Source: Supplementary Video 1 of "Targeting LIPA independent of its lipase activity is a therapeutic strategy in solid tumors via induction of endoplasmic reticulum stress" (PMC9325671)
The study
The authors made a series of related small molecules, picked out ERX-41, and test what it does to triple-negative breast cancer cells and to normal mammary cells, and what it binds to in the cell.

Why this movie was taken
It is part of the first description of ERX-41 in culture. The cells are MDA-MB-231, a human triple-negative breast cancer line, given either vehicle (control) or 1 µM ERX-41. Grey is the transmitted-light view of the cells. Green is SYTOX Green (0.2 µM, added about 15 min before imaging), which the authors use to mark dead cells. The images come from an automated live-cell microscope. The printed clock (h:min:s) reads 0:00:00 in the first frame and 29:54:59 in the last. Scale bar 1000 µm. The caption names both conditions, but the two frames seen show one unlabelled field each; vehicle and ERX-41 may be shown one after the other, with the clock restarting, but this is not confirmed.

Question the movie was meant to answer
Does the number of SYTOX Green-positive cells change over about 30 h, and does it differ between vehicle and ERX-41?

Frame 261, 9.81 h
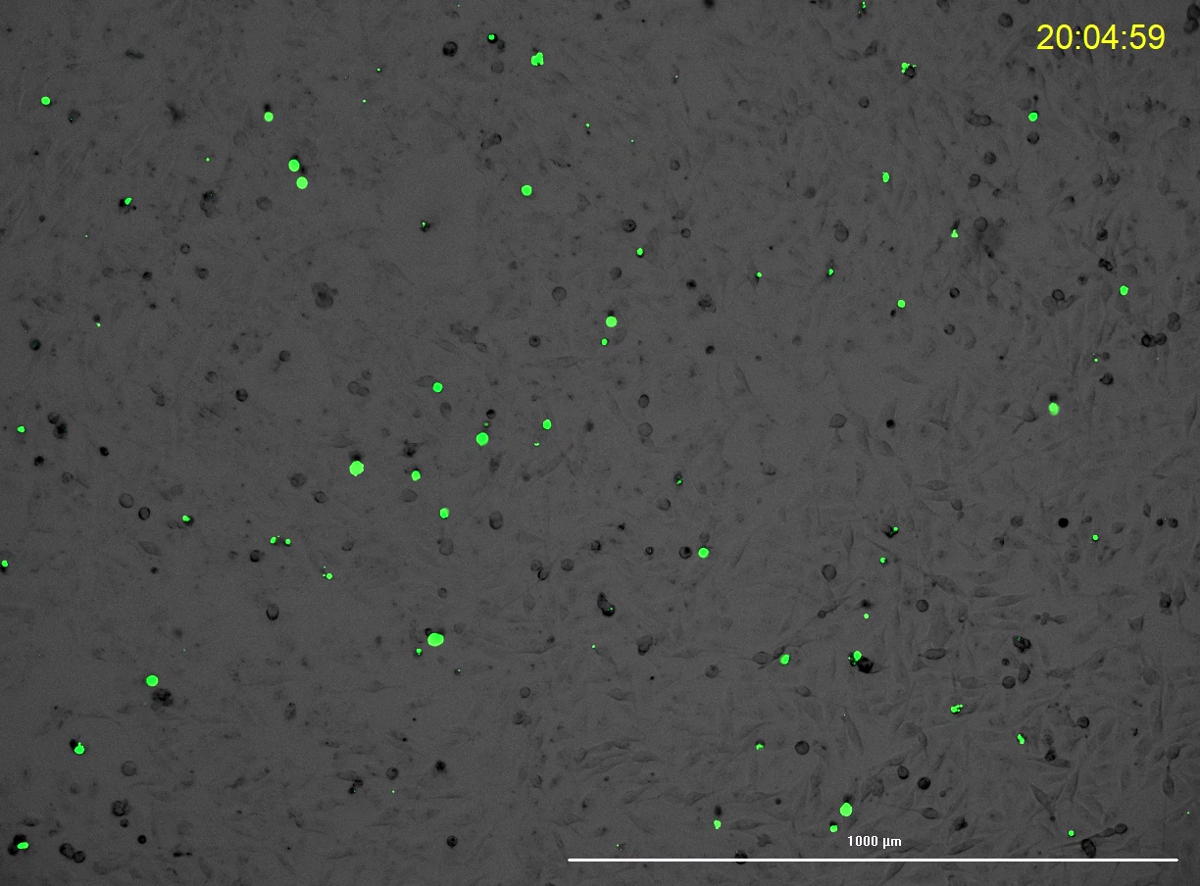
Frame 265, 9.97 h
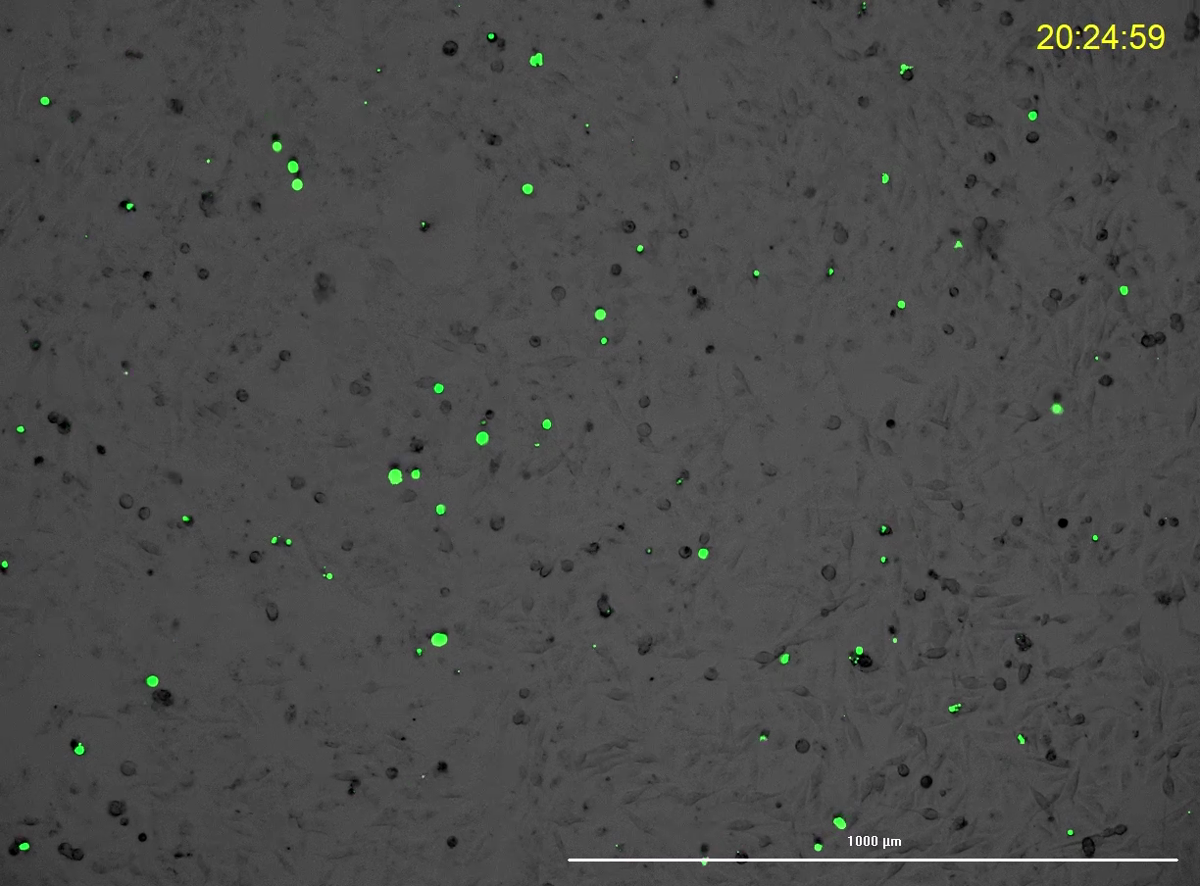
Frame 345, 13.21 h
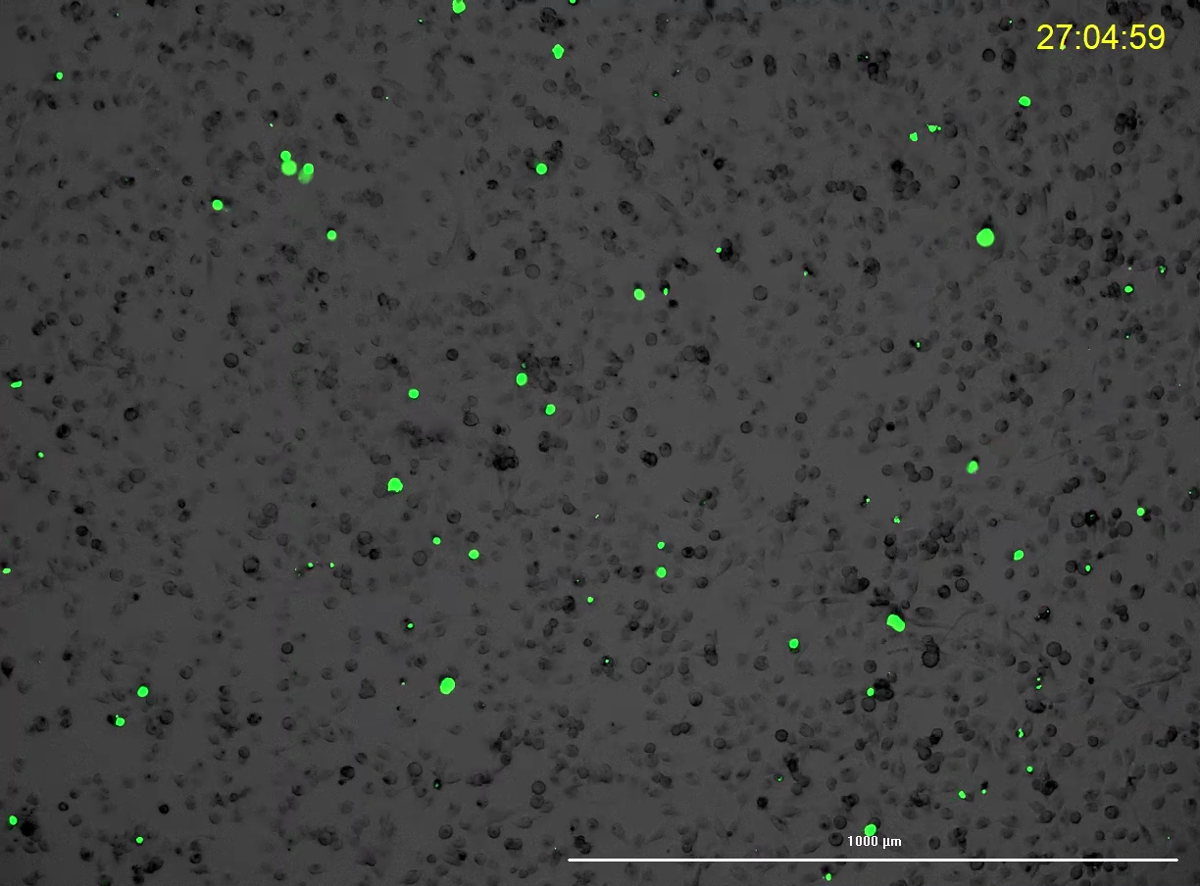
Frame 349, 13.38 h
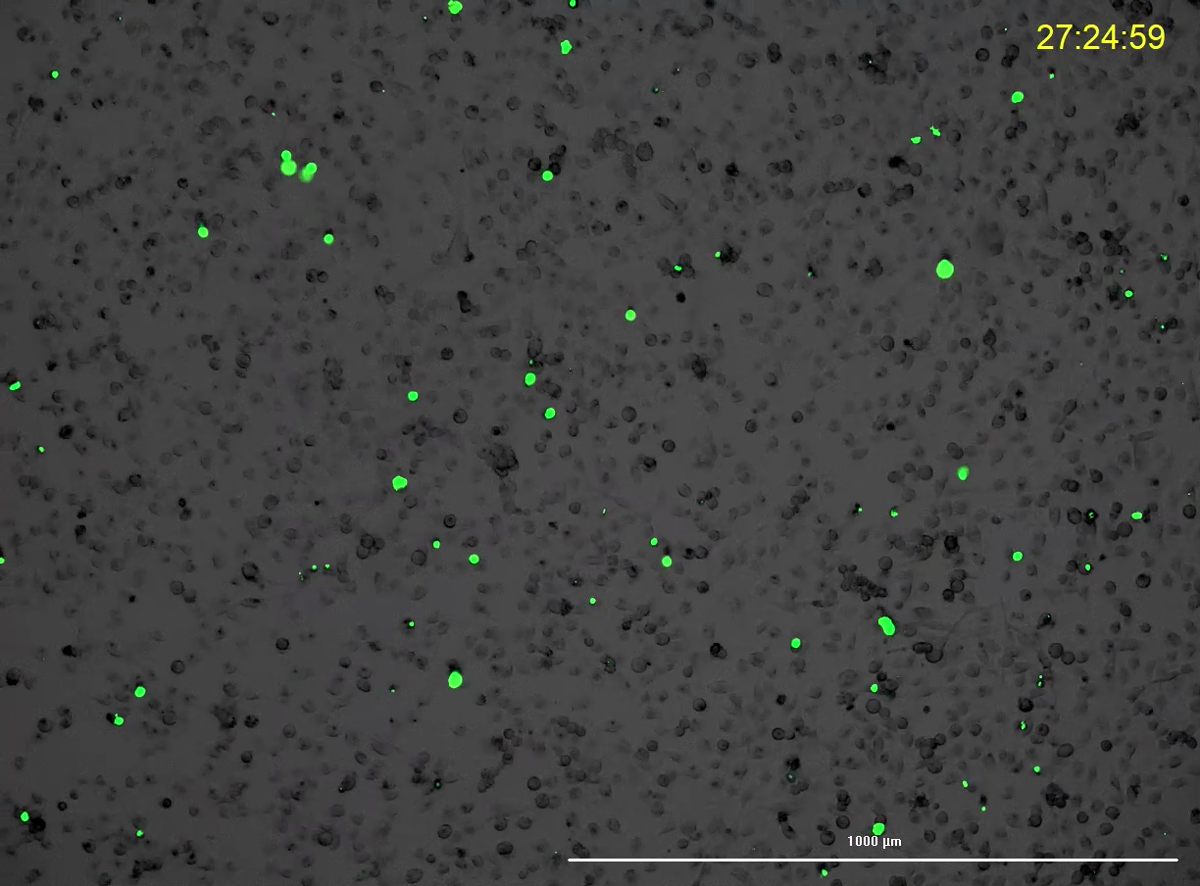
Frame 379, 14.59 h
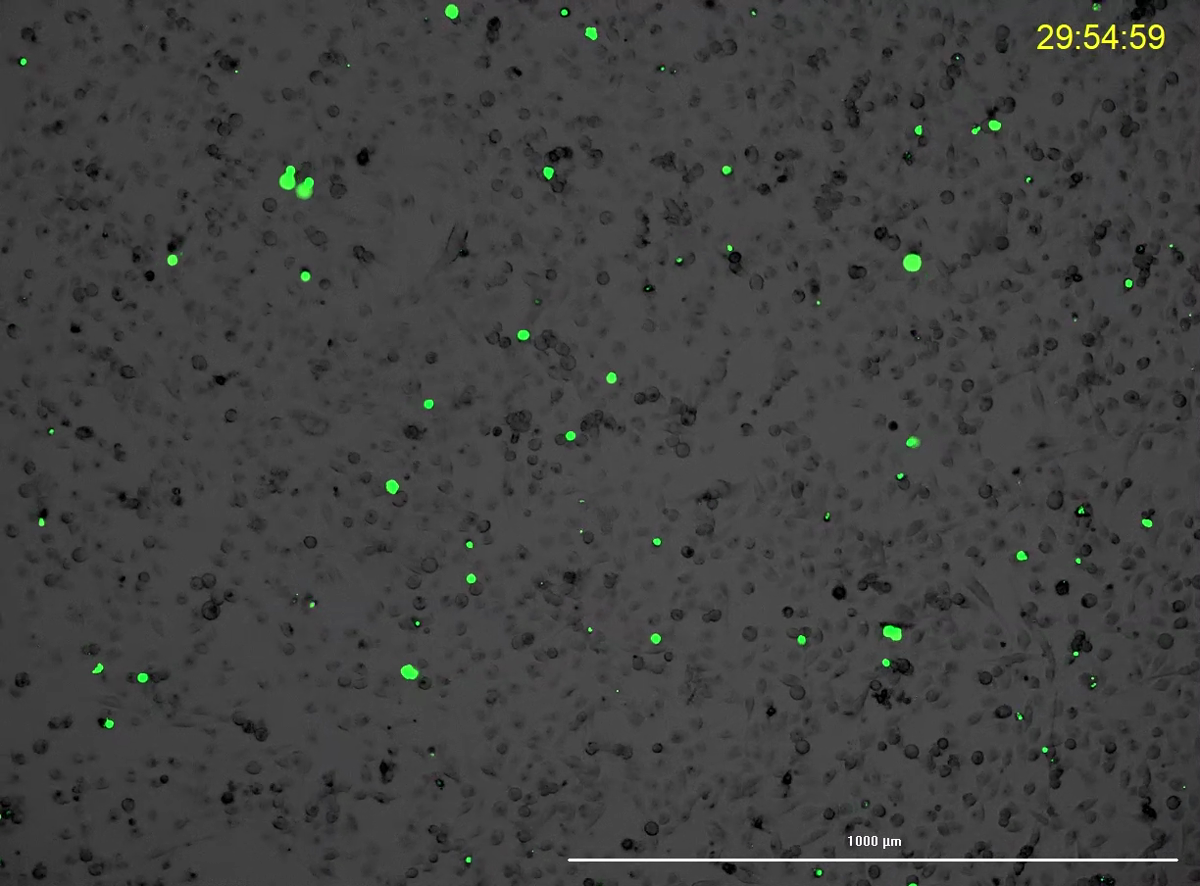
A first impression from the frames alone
Both cultures change shape and contrast at the same clock hour, and an earlier light step is shared too. Seen: the vehicle spindles become short, dark and clumped between about 21.5 and 26 h while staying dye-negative, and the ERX-41 cells contract in the same hours. The background darkens in both. In the contact sheets both fields also appear to brighten between about 7:00 and 8:50. Two transitions at matching hours in separate wells point to the instrument, incubator or room rather than to drug biology. Loss of long tapers in vehicle shows that cells did respond, not only contrast. Inference: temperature, CO2 or pH changed, perhaps turning sublethal drug stress lethal.

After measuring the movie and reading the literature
Something outside the cells changed in both wells
In one drug-killing movie, the picture brightened about 8 hours in and dimmed again at about 22 hours in both the treated and the untreated well; movement nearly stopped in between in both, and the untreated cells then rounded up alive, which points to a shared change in the instrument or culture conditions rather than to the drug.

The cause cannot be tested here: there is no instrument log and no third well from the run. What can be tested is whether both wells change together, and they do.

In 2 of 2 wells the transmitted-light background brightens at about 7.9 h and dims at about 22.2 h, midpoints agreeing within about 10 min, the sampling interval. Two short dips near 9.5 and 12 h are also shared.

The late shape change is clean in 1 of 2 wells. Untreated spindles retract into dark round cells from about 22 h; dark area rises from 3.8% to 13.8%, about 1.2 h behind the background, while SYTOX objects stay at 44-54. The ERX-41 cells contract earlier, but many are dying, so drug death could explain that part. Their dark-object count had also been rising through the bright period, opposite to vehicle.

Movement gives the strongest link. Vehicle objects step about 8-13 µm per 20 min before 7.5 h, about 1.2-3.9 µm at 14-21 h and about 7-13 µm after 22.6 h. ERX objects slow at the same first step, and both wells speed up in both dips. Movement against background is -0.93 (vehicle) and -0.96 (ERX before 21.5 h), beyond every circular shift, although only a few independent events carry that result. Three findings limit it. Dead, SYTOX-positive objects slow too, so active migration is not proved. ERX movement does not recover at the second step. And vehicle dark area drifts partly back by 30 h without a background change.

I infer a shared external change, about 88%. CO2/pH, temperature and mechanical or flow conditions all remain open. MDA-MB-231 adhesion and migration depend on pH, but pH was not measured. The bright, still middle 14 h may itself be the abnormal part.

The reader's idea that this made the drug lethal is not supported: ERX death had reached 34 objects/h before the second step. Afterwards, large green objects slowed to 5/h and then resumed, while small ones appeared at up to 73/h. That is one field and could be ordinary late death.

The paper plots dead-cell number only. Fig. 1k shows the vehicle difference between 20 and 30 h without comment. The conclusion that ERX-41 kills and vehicle does not is untouched; the timing within the 30 h should be read with care. HMEC and SUM-159 movies do not show the sequence (0 of 2), but HMEC movement was not testable. Uncontrolled imaging conditions are a known problem; only this instance is new.

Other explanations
1. Passive movement from vibration, rocking or medium flow, about 15% as the main cause of the movement change. For: SYTOX-positive objects slow about threefold in the vehicle. Against: almost no common drift or neighbour alignment, cells also change shape, and ERX objects stay still in the last 7 h. This is still a shared external cause.
2. Autofocus or thermal focus shift, about 6%. For: contrast changes with background. Against: the same small field converts from spindles to round cells over 1-2 h, and movement changes. No through-focus data exist.
3. Lamp or display change alone, about 3%. For: about 10% change in grey level. Against: shape and movement change.
4. Tracking noise, about 1%. Against: low contrast should add false movement, but bright frames give the lowest values; ERX dim frames after 23 h give low values. The limited search window means dim-state steps are approximate.
5. Time since plating or medium exhaustion, about 3%. For: both wells were probably plated together. Against: reversals at 9.5 and 12 h.
6. Drug effect on the shared part, below 1%. For the late ERX contraction alone, drug death is a full alternative.

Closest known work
Nearest: PMC10858865 (opened by passages), CO2 mini-incubator with MDA-MB-231 time-lapse; says ambient imaging changes temperature, pH and osmolarity. Same general problem. Left as new: only that this particular published movie contains a shared, reversible event.
PMC7177698 (opened by passages): MDA-MB-231 migration peaks near extracellular pH 7.0, adhesion too strong at low and too weak at high pH. Could fit flat-and-still, but fits round-and-fast poorly; pH not measured here.
PMC10685113 (opened by passages): temperature control for live imaging; microglia remained motile at 30 °C, which does not show that cooling stops cells.
PMC9325671 (opened by passages): same movie, dead-cell number only.
PMC13023744 (opened, no live-imaging match). PMC10854701 seen in search only.

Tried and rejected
Whole-frame correlation agreed in vehicle but mixes contrast with movement, so objects were tracked. Axis ratio failed to capture rounding because thresholding misses pale spindles. Cold as the cause of the late rounding was set aside, because rounded vehicle cells move more than spread ones, though dead objects do too. HMEC could not be tracked. Nine searches found no paper that settles temperature versus pH for these cells. A check gave no output.

